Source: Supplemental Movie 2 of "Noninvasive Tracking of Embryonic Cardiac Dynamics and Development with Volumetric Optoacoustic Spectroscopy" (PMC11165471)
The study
The authors image mouse embryos through the belly of living, isoflurane-anaesthetised pregnant CD-1 mice. A nanosecond laser pulse excites the tissue and a spherical ultrasound array records the emitted sound, giving a whole 3D volume per pulse at roughly 0.1 mm resolution.

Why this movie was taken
It is a structural overview of one embryo's whole body at gestational day 16.5, no treatment, no added label. Single panel. Excitation is 800 nm, where oxygenated and deoxygenated haemoglobin absorb equally, so brightness (black through red to yellow-white) mainly reflects total blood. Volumes were acquired at 25 per second. The view is a computed flythrough that starts at the brain and moves through the body, so changes between frames can come from the moving viewpoint as well as from real motion; maternal tissue may also be in view. No clock is printed, and how playback relates to real time is not stated. Scale bar 2 mm.

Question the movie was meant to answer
What internal structures and motion of the embryo can be seen noninvasively with this method, and where?

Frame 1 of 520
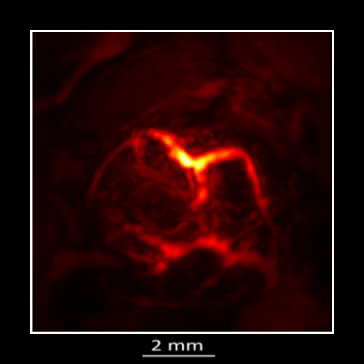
The system is a late-gestation mouse fetus, still in the uterus and living on its own closed circulation. Its heart drives blood through the body and out along the umbilical vessels to the placenta, where gases and nutrients cross from maternal blood without the two bloods mixing. Haemoglobin in red cells supplies the contrast, and at 800 nm the signal reports how much blood is present, not how oxygenated it is. The flythrough will test which organs and movements, above all the heartbeat, can be recognised from blood alone.

It starts in the head, where blood is concentrated in large collecting channels. Two thick arms join near the midline and give off a deeper stem, a pattern that fits the dural venous sinuses: probably the transverse sinuses meeting at their confluence, with a deep midline vein below. These channels drain the brain toward the neck veins. The brain tissue between them is darker, as expected where blood lies in capillaries too fine to resolve at 0.1 mm. A second blood-rich band probably marks vessels at the skull base. Faint streaks outside the head may be maternal or extraembryonic vessels. The filled sinuses show a perfused brain, but one frame cannot show flow or pulsation.

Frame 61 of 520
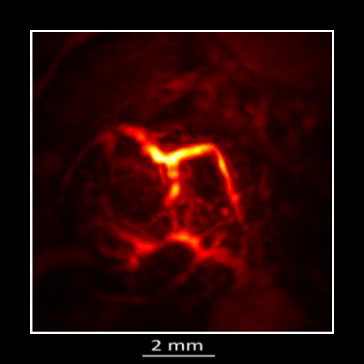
The fetal head is rocked as one piece at intervals, most likely by the mother's breathing. Twice, about 22 frames apart, the sinuses, deep stem and skull-base vessels dip together by 0.3 to 0.4 mm and spring back. If each frame is one volume, the dips come just under a second apart, plausible for an isoflurane-sedated mouse. A slower drift of about 0.75 mm does not return, so the moving viewpoint is its likeliest cause.

The brain's drainage network stays filled and keeps its branching, and thin, roughly parallel vessels now run beyond the stem toward the skull base. They are probably deep cerebral veins or penetrating arteries; blood content alone cannot separate them. The stem and these branches brighten early and then hold steady, which fits a changing view better than real filling.

The sinuses show no pulse, as expected of low-pressure veins, but a faint, rounded blood signal beyond the skull base flickers about every 8.5 frames. That is faster than the rocking and absent from the brain vessels. At 25 volumes per second it would be almost three per second, between the rates reported for fetal mouse hearts at 14.5 and 17.5 days (PMC3951091), so it may be the first hint of the heart.

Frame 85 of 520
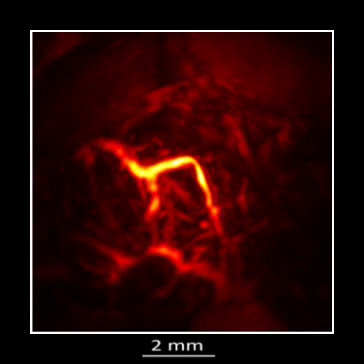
The mother's probable breathing displaces the fetal head again. The sinuses, deep stem, skull-base vessels and tissue outside the head dip together by about 0.4 mm and then largely rebound, about 25 frames after the previous dip. This third dip at a similar spacing makes a repeating rhythm, and because tissue outside the head moves too, the whole uterus is probably being rocked rather than the fetus moving its own head.

At the end the head shifts abruptly, mostly sideways, by about 0.4 mm within a few frames, making about 0.7 mm in total. This comes too early for the next breath of that rhythm. Fine oblique vessels now appear between the stem and the long sinus arm, with more streaks outside the head, while the outlying arc fades. The change includes losses as well as gains, so a different part of the volume has probably come into view; new perfusion is unlikely.

The sinuses keep their shape and blood signal, with no pulse, while the faint mass beyond the skull base goes on flickering every eight or nine frames.

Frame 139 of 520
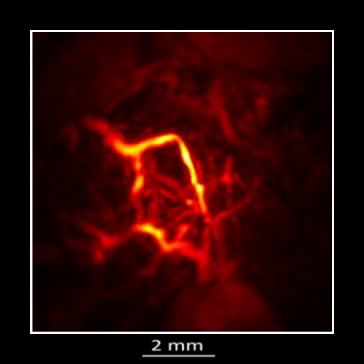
The fetal head goes on riding the mother's probable breathing, while its drainage network keeps its shape. Two more dips of about 0.3 mm, some 23 frames apart, carry the sinuses, stem and skull-base vessels together and let them return. Afterwards they drift by about 0.6 mm, and the visible set of vessels changes too. The confluence dims as the skull-base band brightens, so the view has probably advanced deeper; a redistribution of blood would be a weaker explanation. The lasting shift I described last time was therefore probably also the viewpoint.

The long sinus arm can now be traced past its former end, taking up an oblique side branch and continuing faintly toward the skull base. This is the course of a transverse sinus becoming the sigmoid sinus, which carries brain blood to the internal jugular vein.

Beyond it, the rounded, diffuse blood-rich mass shows more clearly. It still brightens and dims at roughly the same interval as before, though the rhythm is weak here. A fetal heart lying beyond the neck is therefore a reasonable guess, but liver, placenta or maternal tissue is not excluded.

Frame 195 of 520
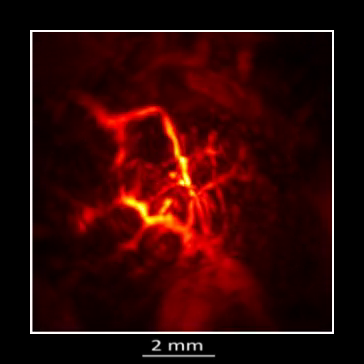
The fetal heart probably lies in the blood-rich mass beyond the skull base, because the mass now pulses visibly. It brightens and dims about every 8.5 frames, by roughly a tenth of its signal, while the brain vessels do not share that rhythm. The beat is nearly three times as fast as the head's rocking, so breathing cannot explain it.

The head bobs three times by about 0.3 mm, some 23 frames apart, as expected of maternal breathing, and over the whole interval shifts about 0.8 mm with the changing view.

The brain's venous tree is shown deeper in the head, where many thin vessels gather into the long sinus arm. At the arm's far end a fan of fine branches meets at one node, becoming more distinct as the confluence and deep stem fade. Since gains and losses coincide, the viewpoint is probably advancing rather than blood being redistributed. Converging tributaries suit a sagittal sinus collecting cortical veins at least as well as my transverse-to-sigmoid reading, which I now hold less firmly; flow direction is not visible. Skull-base vessels increasingly ring a dark, roughly 1 mm space with a faint blood signal inside, possibly the eye or inner ear.

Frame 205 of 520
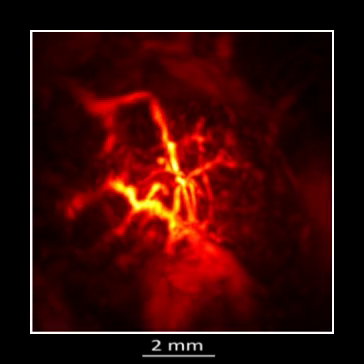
The blood-rich mass beyond the skull base behaves as a beating heart would, and its two forms can now be told apart. It rounds up near the skull base, falls back to a dimmer, more elongated form farther down the body axis, then rounds up again, all within about nine frames. This is a little more than one cycle of the pulsing already noted, and it shows what the brightness change consists of: blood signal moving between a nearer and a farther part. The mass lies where the chest should follow the neck. The brain vessels dim in the same trough, so part of the fall is a signal fluctuation across the whole volume, but the first rise comes without a matching rise in them, and the change of form cannot come from a uniform dimming. Liver or placenta moving through the view would not be expected to keep this interval.

The brain's drainage tree shifts by about 0.4 to 0.5 mm without rebounding, and tissue outside the head shifts by a different amount, which fits a turning viewpoint. The fine tributaries still converge on the same node, while the ringed dark space becomes less distinct as neighbouring blood signal overlaps it.

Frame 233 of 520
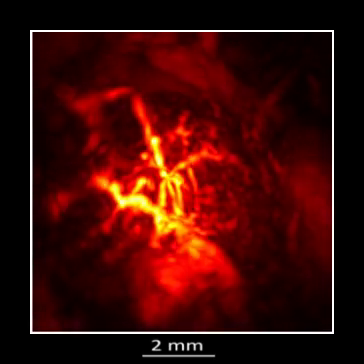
The fetal heart beats regularly in the blood-rich mass beyond the skull base. Three times the mass switches between a rounder filling close to the skull base and an elongated oval of blood farther down the body axis, about 8.5 frames per cycle, while the brain vessels keep their branching. Blood passing between chambers, perhaps atria nearer the neck and ventricles beyond, would produce this exchange. Maternal breathing is a poor fit, because the head dips by about 0.4 mm and returns only once while the mass completes three cycles. If each frame is one volume at 25 per second, the rate is about 176 beats per minute, between the 148 and 206 reported for fetal mice at 14.5 and 17.5 days (PMC3951091). The individual chambers cannot yet be separated.

Later, the mass and the cerebral vessels brighten together as the head ends about 0.4 mm from where it began. That shared gain probably reflects the changing view or signal level, not increased blood volume.

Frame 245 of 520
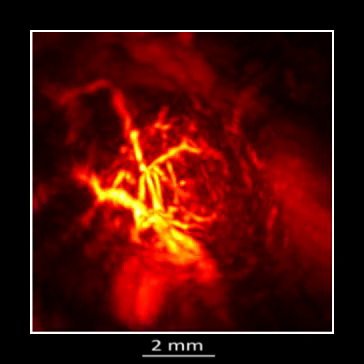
The fetal heart continues its cycle, and the blood-rich mass passes through one more full exchange. Blood signal lies near the neck at first, then fills an elongated oval farther down the body axis. It returns to a rounder form near the neck, then fills the oval again at the end while the region above it dims. The cerebral vessels keep their branching and do not alternate with it, so local filling and emptying explains this better than whole-volume flicker or maternal breathing. The oval now shows two lengthwise parts, possibly the two ventricles on either side of the septum, but a fold or overlapping vessel could look the same.

Between brain and chest, the skull-base vessels gather into a thick, brightening bundle toward the neck, where the jugular veins and carotid arteries should run. The head completes another breath-like dip and rebound early on and ends about 0.6 mm from where it began. Diffuse tissue outside it brightens too, so the gain probably reflects the advancing view rather than more blood entering the neck.

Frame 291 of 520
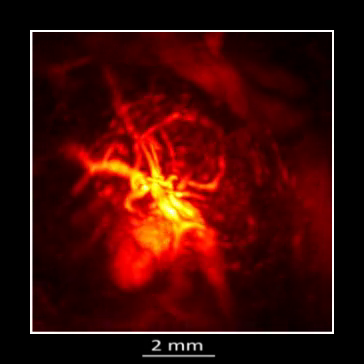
The fetal heart keeps its steady beat through five more exchanges, now seen between two blood-filled compartments in series. Each cycle takes eight or nine frames: blood concentrates near the neck, then fills the elongated oval farther down as the upper part dims. Toward the end the upper part becomes a brighter lobe beside the neck vessels, separated by a faint cleft from a rounder lobe farther down the body. Atria and great vessels above ventricles is the likely arrangement, so the lengthwise parts I tentatively called two ventricles remain unconfirmed.

The head sways briefly by about 0.4 mm, as with maternal breathing, then shifts abruptly by about 0.7 mm. The upper cerebral vessels dim while the neck bundle resolves into parallel channels, probably jugular veins and carotids, with a fork that may lead toward a forelimb. This simultaneous loss and gain suggests an advancing view, not diverted blood.

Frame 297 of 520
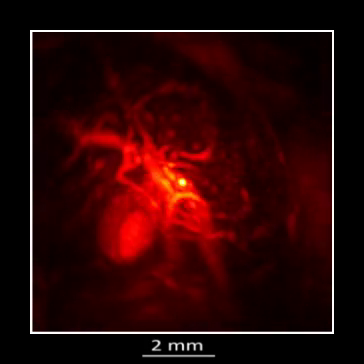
The fetal heart now appears to pass blood from its upper compartment to its lower one, the clearest view so far of atria filling ventricles. The lobe beside the neck vessels is well filled at first and brightens slightly. It then loses its signal quickly as the oval farther down the body gains a bright core. The neck vessels drift steadily by about 0.8 mm, as with an advancing view, but that view could also have cut away the upper lobe. The oval's simultaneous filling and the earlier repeated exchanges favour a heartbeat.

The core sits off-centre within a dimmer rim. It is probably a blood-filled ventricular cavity, with the rim either less blood-rich myocardium or the other ventricle.

At the end all vessels and the oval dim together, while one spot in the neck bundle stays bright; this is probably display scaling, not blood loss. With the upper lobe emptied, a thin vessel is visible running toward the neck bundle, whose fork now arches over a darker space, perhaps near the shoulder.

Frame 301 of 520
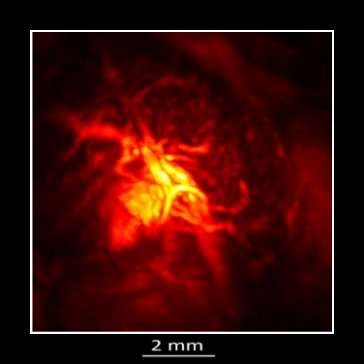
The fetal heart now runs the exchange in reverse: the upper compartment, probably the atria, refills as the lower one empties, which fits ventricular ejection with atrial filling. The refilling starts faintly while every other vessel is still dim, so it is not just the later overall brightening. The lobe beside the neck vessels then swells quickly and covers the thin vessel exposed before. Meanwhile the oval farther down the body narrows to about half its width and its tip draws slightly toward the neck, as a contracting ventricle's would. Some of the blood gained above probably also returns from the veins.

The neck vessels keep their branching and shift by only about 0.2 mm, so a moving viewpoint could not easily restore the upper lobe; this weakens my earlier alternative that the view had cut it away. The neck vessels and fork brighten together and the lone spot stops dominating, again suggesting display scaling rather than added blood. The refilled lobe looks folded, possibly from atrial appendages or overlapping great vessels.

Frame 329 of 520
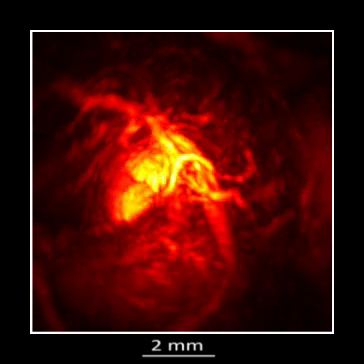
The fetal heart runs its exchange three more times at an even pace of eight or nine frames: the lower compartment fills as the upper empties, then the upper refills as the lower narrows. The swings stay about equally deep, and the surrounding vessels keep their branching, so atria filling ventricles and ventricles then ejecting remains the best explanation. The dim rim around the oval widens and shrinks with it, as expected of a wall or second ventricle belonging to the same pump. At the end both compartments are blood-filled, separated by a cleft that is probably the atrioventricular groove; this moment falls between upper-full and lower-full, so it is a mid-cycle view.

The fork I placed near the shoulder is better read as a great vessel: it leaves the heart's upper end, hooks over, and joins a broad trunk running down the body. Aortic arch and descending aorta fit, though an arching vein remains possible. As the view shifts about 0.8 mm, head vessels fade and a streaked, blood-rich region emerges below the heart, probably liver.

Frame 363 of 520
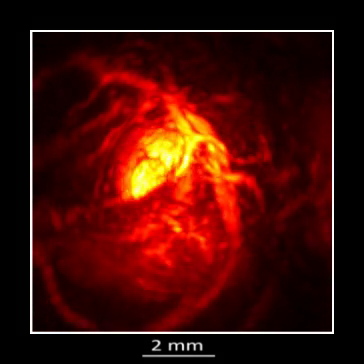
The fetal heart keeps pumping in the same two-step pattern, with four more beats in this interval. Each time the lower compartment, probably ventricular, narrows while the upper fills, then broadens to an oval as the upper empties. The spacing stays at eight or nine frames and the emptyings look similarly complete, so the rhythm is steady; both compartments hold blood at the end because that view falls in mid-cycle.

Each emptying of the upper compartment uncovers a short, bright channel meeting the foot of the arch, probably a caval vein or outflow vessel. The arch itself holds its shape, so any arterial pulse is below what these views reveal.

At the end the whole body shifts abruptly by about 0.5 mm, from breathing or viewpoint. The probable liver brightens into branching vessels, and a column of blood appears between it and the heart, possibly the inferior vena cava carrying placental and body blood upward. Curved vessels bounding the abdomen also sharpen, so a better view is likelier than new filling.

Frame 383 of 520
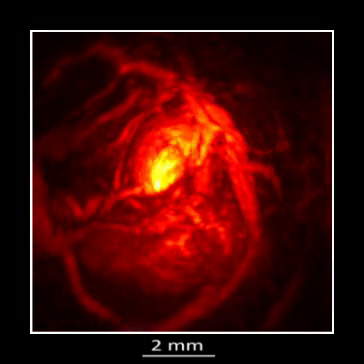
The fetal heart runs at least two more exchanges. The lower compartment, probably ventricular, first fills as the upper one dims, then narrows sharply while the upper swells. It broadens into a full oval with the upper nearly empty, narrows again, and ends refilled after a stage when both hold blood. The arch and descending trunk keep their shape, so the chambers, not the view, account for this alternation. That the oval's bright core sits within a wide dimmer rim even when full favours a cavity enclosed by myocardium, though a second ventricle is not excluded.

The last emptying exposes two short parallel channels where I described one, possibly outflow vessels or a caval vein beside one. The arch dims then too, but so do other vessels, so display scaling is likelier than a pulse.

A steady 0.6 mm drift fits the advancing view. It sharpens a thin vessel-like line from the apex toward the front body wall, with a dark gap above the liver, perhaps at the diaphragm. Another line reaches the liver from the abdominal margin, possibly the umbilical vein.

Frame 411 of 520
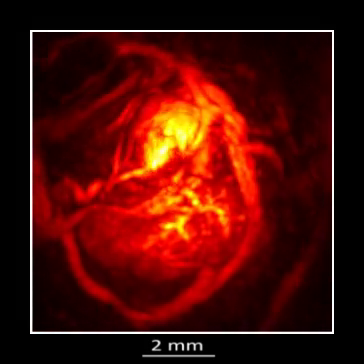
The fetal heart completes more beats at the same interval: its upper compartment, probably the atria, refills four times as the lower, probably ventricular, compartment narrows. Between these, the lower one broadens into a full oval three times while the upper empties. The apex stays joined to the line toward the front body wall while the shape changes mainly above it, as expected of chambers changing volume rather than a heart merely swinging.

The vessel circuit that this pump feeds is also clearer. The descending trunk, probably aorta, now appears to continue into the curved band around the lower abdomen, which rises along the front wall to where the line into the liver begins. I read these tentatively as the umbilical artery leaving and the umbilical vein returning at the umbilicus, since the mouse cord carries one of each (PMC11137303). Body-wall vessels could project similarly, and flow direction is invisible.

Liver branches brighten abruptly at the end as the body shifts. The liver and other vessels also dim and recover with each beat, darkest when the bright lower chamber is full, so view or signal scaling is likelier than sudden filling.

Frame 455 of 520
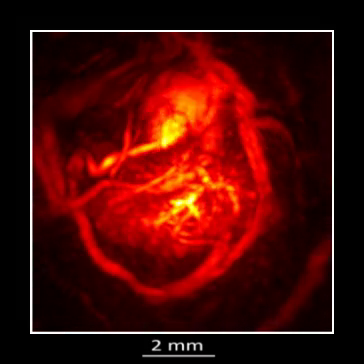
The fetal heart beats five more times at its steady interval of eight or nine frames. In each beat the lower, probably ventricular, compartment widens from a narrow wedge into a broad oval as the upper one, probably the atria, empties, and then narrows as the upper refills. Filling and emptying are quick, each taking only a few frames, and the apex stays in place while the oval grows above it. At 25 volumes per second a cycle would last about a third of a second.

The column I called the inferior vena cava stays visible through these beats, as expected of a continuous venous return. By the end the line from the abdominal margin runs continuously into the liver's bright branches, strengthening my umbilical vein reading; the ductus venosus cannot be distinguished. The aortic trunk and abdominal loop keep their shape. The trunk's width shows no change in step with the heart, so an arterial pulse is not resolved. The body's early shift of about 0.7 mm does not return, which suits a changing view, while a later rise and fall of about 0.3 mm suits breathing.

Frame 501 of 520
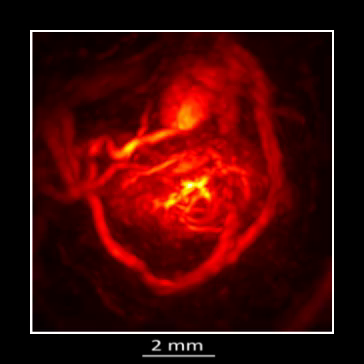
The fetal heart goes on beating steadily. Its lower, probably ventricular, core fills and empties five times, again every eight or nine frames, and by the end has filled once more, with the upper, probably atrial, region regaining blood in between. In the last few frames heart and body vessels dim together while the liver's brightest branches hold, so the view or signal level has changed there rather than the beat weakening.

The umbilical plumbing is the clearer gain. The line I placed between the apex and front body wall now looks like a blood-filled vessel that hooks at the wall and descends to the point where the liver-bound line and the abdominal loop meet. It is therefore probably a body-wall or umbilical-region vessel overlapping the apex rather than part of the heart, and it leaves a second candidate for the umbilical or vitelline vein.

The liver's branches stay filled, suiting steady venous supply. Behind them, a second channel joins the abdominal loop beside the aortic trunk, perhaps the lower vena cava; a second umbilical artery is unlikely in a mouse, whose cord has one (PMC11137303). Heart, loop and trunk end displaced together by about 0.4 to 0.6 mm after two brief excursions, which breathing, the viewpoint or both could produce.

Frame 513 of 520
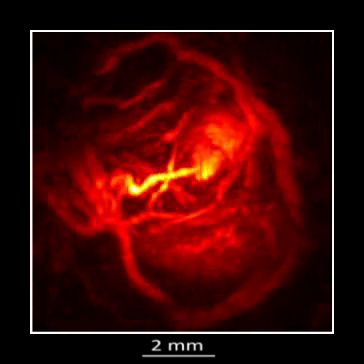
The fetal heart is still pumping. Its lower, probably ventricular, core narrows as the upper, probably atrial, region gains blood, then broadens into a full oval and narrows again as the upper region refills. Liver branches and abdominal loop barely change shape during the first of these beats, so chamber filling and ejection explain this better than signal level.

Then the view jumps, displacing the heart by about 1.5 mm and the umbilical junction by about 1.2 mm within three frames. The liver's bright branches and the trunk I called aorta fade together, too broadly for a real loss of blood. The vessel overlapping the apex brightens and shows crossing side branches, supporting a body-wall vessel that feeds or drains the umbilical region. Slender, roughly parallel vessels now appear beside the heart, probably intercostal or forelimb vessels, while strands fan out at the umbilical junction, perhaps cord vessels.

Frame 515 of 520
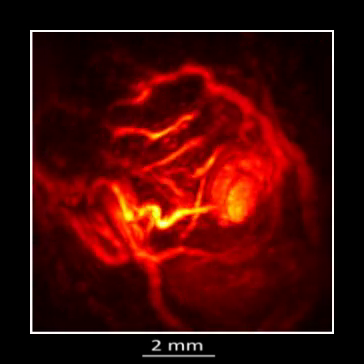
The fetal heart takes another filling step. Its lower, probably ventricular, compartment starts as a narrow bright core with blood held above it and barely changes at first. It then broadens into an oval as the upper, probably atrial, region dims. A dimmer crescent lies beside the filled core, with a faint dark line between them. That makes two ventricles flanking a septum more plausible than a simple myocardial rim, though neither is proven.

The vessel overlapping the apex now tapers and stops short of the core, strengthening my reading that it is a body-wall vessel rather than part of the heart. Where it hooks at the wall, it meets a bright limb from the umbilical junction, and the fanned strands there resolve into looped, parallel channels outside the body. Cord vessels are now the likelier identity.

The body shifts about 1.2 mm in two similar steps. Slender vessels beside the heart sharpen while the liver fades, so a changing view is likelier than redistributed blood.

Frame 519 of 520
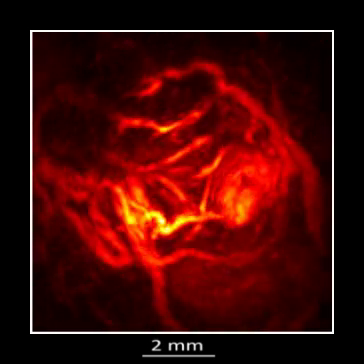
The fetal heart ends the movie on one more filling and probable ejection. Its lower, probably ventricular, core first enlarges and brightens, stays full briefly, then shrinks quickly as the upper, probably atrial, region regains blood. The slender vessels nearby keep their form, so local emptying explains this better than a general loss of signal. The emptied core leaves two blood-rich limbs around a darker notch, joined near the apex. Two ventricles flanking a septum would fit, but so would one cavity folded by contracting muscle.

The vessel near the apex again reaches the heart's outline, so the gap I described was weak evidence that it is separate; its steady course while the core changes still favours a body-wall vessel. More parallel strands resolve beside the umbilical junction, supporting cord vessels, although new blood need not have entered them: the body shifts unevenly, by about 0.3 mm near its upper margin and less at the junction, which suits a turning view.

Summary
A late-gestation mouse fetus runs a single linked circulation: the heart drives blood to brain and body, and umbilical vessels exchange it with the placenta. Total haemoglobin reveals this plumbing.

Frames 1–205 show the brain's drainage: probable transverse sinuses meeting at a confluence, then fine tributaries converging on one node. These vessels keep their shape and show no pulse, while the head dips by 0.3 to 0.4 mm roughly every 23 frames, probably with maternal breathing.

A blood-rich mass beyond the skull base already flickers about every 8.5 frames at the start, pulses clearly by frames 139–195, and by frames 291–301 is two compartments exchanging blood. The upper, probably atrial, fills as the lower, probably ventricular, narrows, then the reverse. This recurs every eight or nine frames with little change of pace up to about frame 500, and further beats follow to frame 519.

By frame 411 a probable aortic arch and descending trunk lead into a loop around the abdomen, probably including the umbilical artery, and a probable umbilical vein enters the liver's branches. By frame 519 looped, parallel channels, very probably cord vessels, lie outside the umbilical junction.

Playback is not tied to a clock here. If each frame is one volume at 25 per second, the heart beats about 176 times a minute and the breath-like dips come about 64 times a minute. A clocked companion movie of a heart at the same gestational day gives the same beat in frames, and the rate lies between the 148 and 206 reported at 14.5 and 17.5 days (PMC3951091).

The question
The movie answers this well for the layout of large vessels and for a regular fetal heartbeat, less well for naming parts. Brain sinuses are clear in frames 1 and 205, neck vessels, heart and arch in 301, and heart, trunk, liver branches and abdominal loop in 411. Frame 519 shows body-wall and cord vessels.

The convincing fetal motion is the heart's, because its compartments alternate at a fixed interval while nearby vessels hold their form. A second, slower rhythm moves the whole head and the tissue around it, most evenly in frames 1–266, and fits maternal breathing; later it is harder to separate from the moving viewpoint. Abrupt shifts with a changed set of vessels, as at frames 84, 287–293 and 511–515, are probably the view. Individual valves, a definite septum, arterial pulses, flow direction and independent limb movement are not resolved.

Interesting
1. The lower heart compartment has a bright core within a dimmer rim, and at frame 519 two limbs flank a dark notch. This could be myocardium around one cavity or two ventricles beside a septum. I am confident of the pattern, not the anatomy. The beat is regular enough to sort fixed-view volumes by phase; comparing these with fetal ultrasound and histology would decide.

2. Liver branches are much brighter than the tissue between them, and a vessel from the umbilical region runs into them (frame 411). Placental return may supply them, with moderate confidence; hepatic veins may contribute, and uneven illumination could exaggerate the contrast. Their brightness also falls when the lower heart chamber is full, probably because the display is scaled to the brightest blood. Multi-wavelength oxygenation maps and Doppler could separate these, since umbilical venous blood should be better oxygenated than hepatic venous blood.

3. A bright vessel near the apex joins the front wall and umbilical region (frames 411 and 519). It could be a body-wall vessel or vitelline vein overlapping the heart. I favour body wall, with low confidence. Rotating the unprojected volume, then vascular casting or micro-CT of the same fetus, would trace its ends.

